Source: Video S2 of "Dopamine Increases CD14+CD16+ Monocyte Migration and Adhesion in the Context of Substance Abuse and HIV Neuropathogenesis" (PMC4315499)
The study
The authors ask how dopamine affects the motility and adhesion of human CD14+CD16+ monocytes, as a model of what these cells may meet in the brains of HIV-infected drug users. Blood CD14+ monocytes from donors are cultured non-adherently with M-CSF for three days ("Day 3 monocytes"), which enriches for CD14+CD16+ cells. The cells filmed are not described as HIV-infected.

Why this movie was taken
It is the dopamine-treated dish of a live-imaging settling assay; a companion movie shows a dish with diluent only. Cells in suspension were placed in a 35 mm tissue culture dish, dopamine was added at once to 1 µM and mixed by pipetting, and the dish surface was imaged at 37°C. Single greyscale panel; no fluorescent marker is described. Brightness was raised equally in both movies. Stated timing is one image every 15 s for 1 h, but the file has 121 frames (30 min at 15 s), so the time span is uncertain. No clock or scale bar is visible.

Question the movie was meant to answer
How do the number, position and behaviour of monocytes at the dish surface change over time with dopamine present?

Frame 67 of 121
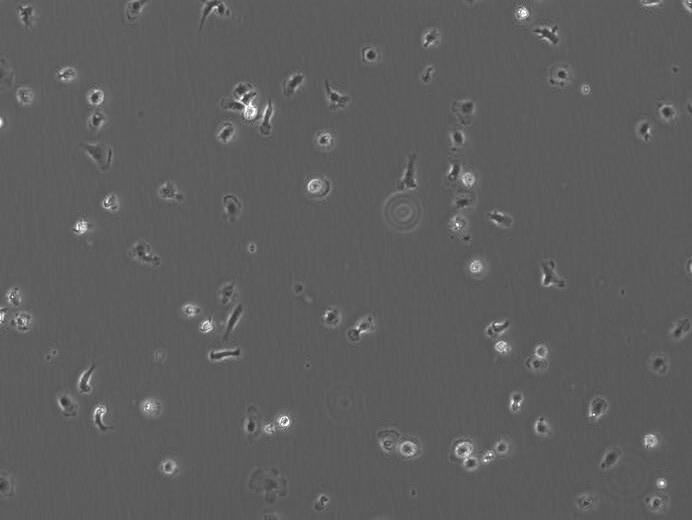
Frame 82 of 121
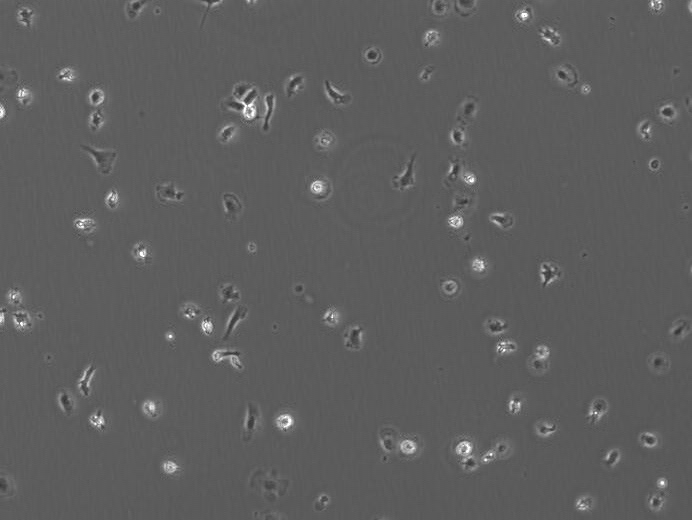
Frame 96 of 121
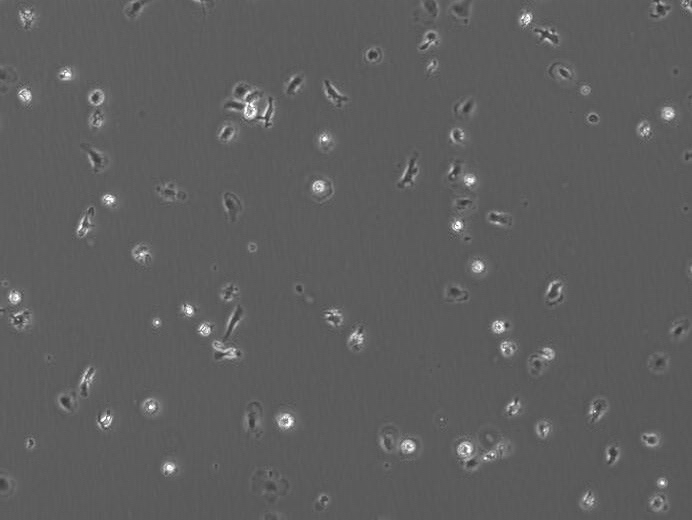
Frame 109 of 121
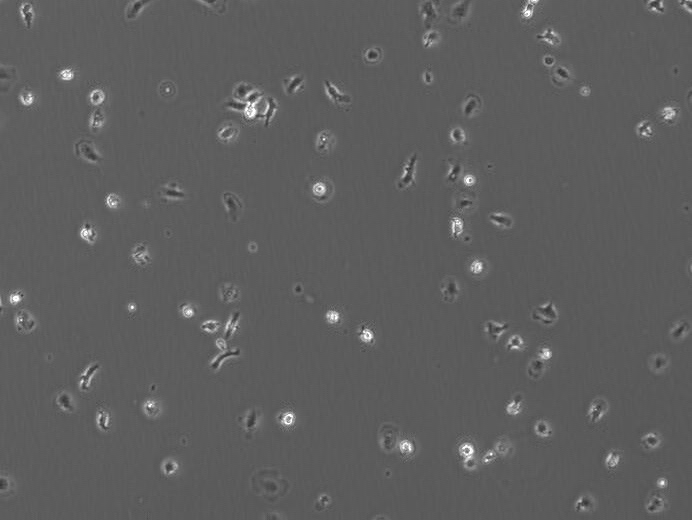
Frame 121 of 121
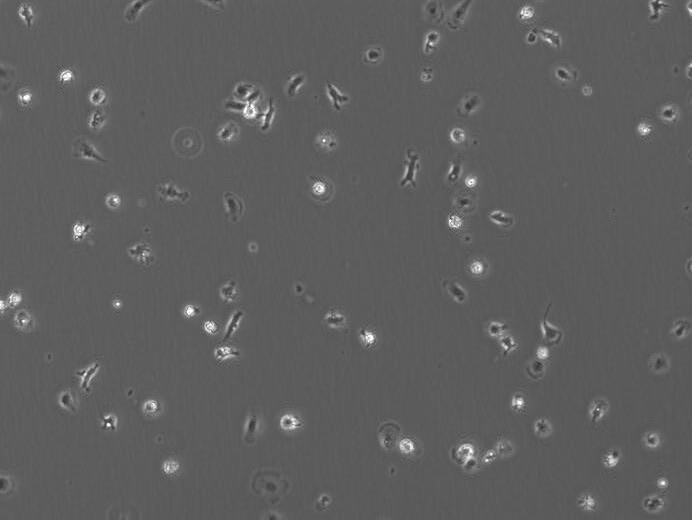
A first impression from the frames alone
A late arrival spreads while earlier settlers are rounding, suggesting a clock set by contact. Seen: a cell that appears on the plastic at about frame 76 is a dim ring by frame 82 and a flat dark cell by the mid-90s, staying flat to the end, while many older cells have returned to bright, round cores. The notes report the landing but not what it implies. Inference: had the whole dish become hostile to spreading (light damage, pH, dopamine oxidation), this cell should have been affected too. Rounding may instead follow time since surface contact. It is one cell, and newcomers may differ in subset.

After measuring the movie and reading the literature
Two latecomers spread, others do not; no clock
A blood cell that touches the dish late, when some older cells are turning bright and compact again, still flattens, as does one other latecomer, but at least five other late bodies never do, so the dish can still support spreading in some cells while nothing shows that each cell runs a clock set by its own first contact.

The tests that the claim needs come first. Aligning cells by landing gave no support: re-rounding times scatter by 23.7 frames, subtracting landing time leaves 23.75, and the correlation is 0.08 in 24 cells. It had little power, because early cells land almost together; simulated contact and movie clocks give overlapping correlations. Asking whether other late arrivals spread gave a mostly negative answer: of eight followable late bodies, two spread fully, one darkened partly and five did not. Adding fresh cells to an aged dish cannot be done here.

The first reader's cell is nevertheless real. It is absent just before frame 76, appears bright, becomes a grey ring by 82 and a thin flat cell by 84-86, and stays flat, later elongating, to the end. A second cell, at the top edge, does the same from frame 78. These two show that the dish can still support spreading in some cells, the sound half of the inference. The five non-spreaders are mostly small and drifting, and may be debris, dead cells or another type, but the first reader's own refutation criterion is partly met. One arrival rolled, bright, for about twelve frames before darkening, so reaching the surface and starting to spread are separable.

The background needs tempering. Of 59 older cells followed, 23 brighten, 30 hardly change and 6 darken. Eleven of 63 re-spread, and one left-edge cell alternates repeatedly. Re-brightening also occurs with diluent alone, so dopamine is not required. Actual contraction was not demonstrated by area.

The latecomers staying flat is weak evidence. Early cells flat at frame 86 stayed flat in 9 of 11 cases, against 19 of 20 and 19 of 21 for cells flat at frames 20 and 25. Two newcomers separate the models by a ratio of only about 1.3 (inference). Later settlers were not darker than the earliest, which also goes against a contact clock.

Landing may not be first contact. The paper's settling plateau is at 15 minutes and figure panels suggest about 30 s per frame (inference), so this cell comes well after it and may have been carried or detached from elsewhere.

The source counts settling, fixed-cell spreading and adhesion, not this. Rapid monocyte spreading on contact is known (PMC4528201). Best reading: ordinary spreading by two late cells amid heterogeneous, partly reversible shape change; cause untested.

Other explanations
1) Per-cell contact clock: for it, 2 newcomers stay flat while part of the older set re-brightens. Against it, no gain from landing alignment, about half of older cells never brighten, and later settlers are not darker than earliest ones. Early landings span SD only 4.3 frames and simulation expects correlations -0.18 to 0.50 (contact) or -0.33 to 0.35 (movie), so undecidable here. 0.08. 2) Whole-dish change (light, pH, depletion, oxidised dopamine): a complete block on spreading is excluded by 2 newcomers; a partial one is not, and 5 of 8 late arrivals failing to spread, plus 4 of 4 in control, is in its direction, though small size and sideways motion offer another reason. Flat-to-bright events 0/650 cell-frames in 20-45 and 4/371 in 70-95 fit age and movie time equally. Dopamine-specific forms are disfavoured by the control. 0.13. 3) Focus drift faking brightening: 23 up, 30 unchanged, 6 down in one field and visible shape change argue against it as main cause. 0.04. 4) Newcomers not naive (detached elsewhere, re-landed): at frame 75 a sharp bright ring lies on a spread cell about 75 px away and is gone at 76; same identity not established. Not a separate shape mechanism but it would break the landing = first contact premise; not excluded.

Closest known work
Nearest opened besides the source: PMC4528201: human monocytes on fibronectin quickly began to spread on contact by interference reflection microscopy and flattened during 60 min. Same: contact-triggered spreading within minutes. Differs: fibronectin, no comparison of late arrivals with ageing neighbours, no re-rounding in passages read. PMC4315499 (source, opened): same dish; population settling and early spreading only. PMC3376739 (not opened, abstract): RhoB-depleted cells often round up while migrating; different perturbation. Left as new: only the unplotted description of two late spreaders beside re-brightening and non-spreading cells.

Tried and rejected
My first count of 2 of 2 late landers spreading was biased: the filter demanded stationary or large bodies and dropped moving ones; recounted as 2 full and 1 partial of 8. Landing-time against movie-time alignment: no gain, and insufficient power. Earliest against later settlers at matched frames: later ones were not darker (26.8 vs 21.2 at frame 90 in main, 38.7 vs 18.8 in control with n=5), against a contact clock but confounded. Thresholded area as a rounding measure: confounded by halo. A bright cell at upper left at frame 60 that looked new is an older cell changing shape. The control part of a check stopped on an empty list and was rerun in a check. Adding fresh cells to an aged dish, and dopamine pre-incubation, cannot be run here.

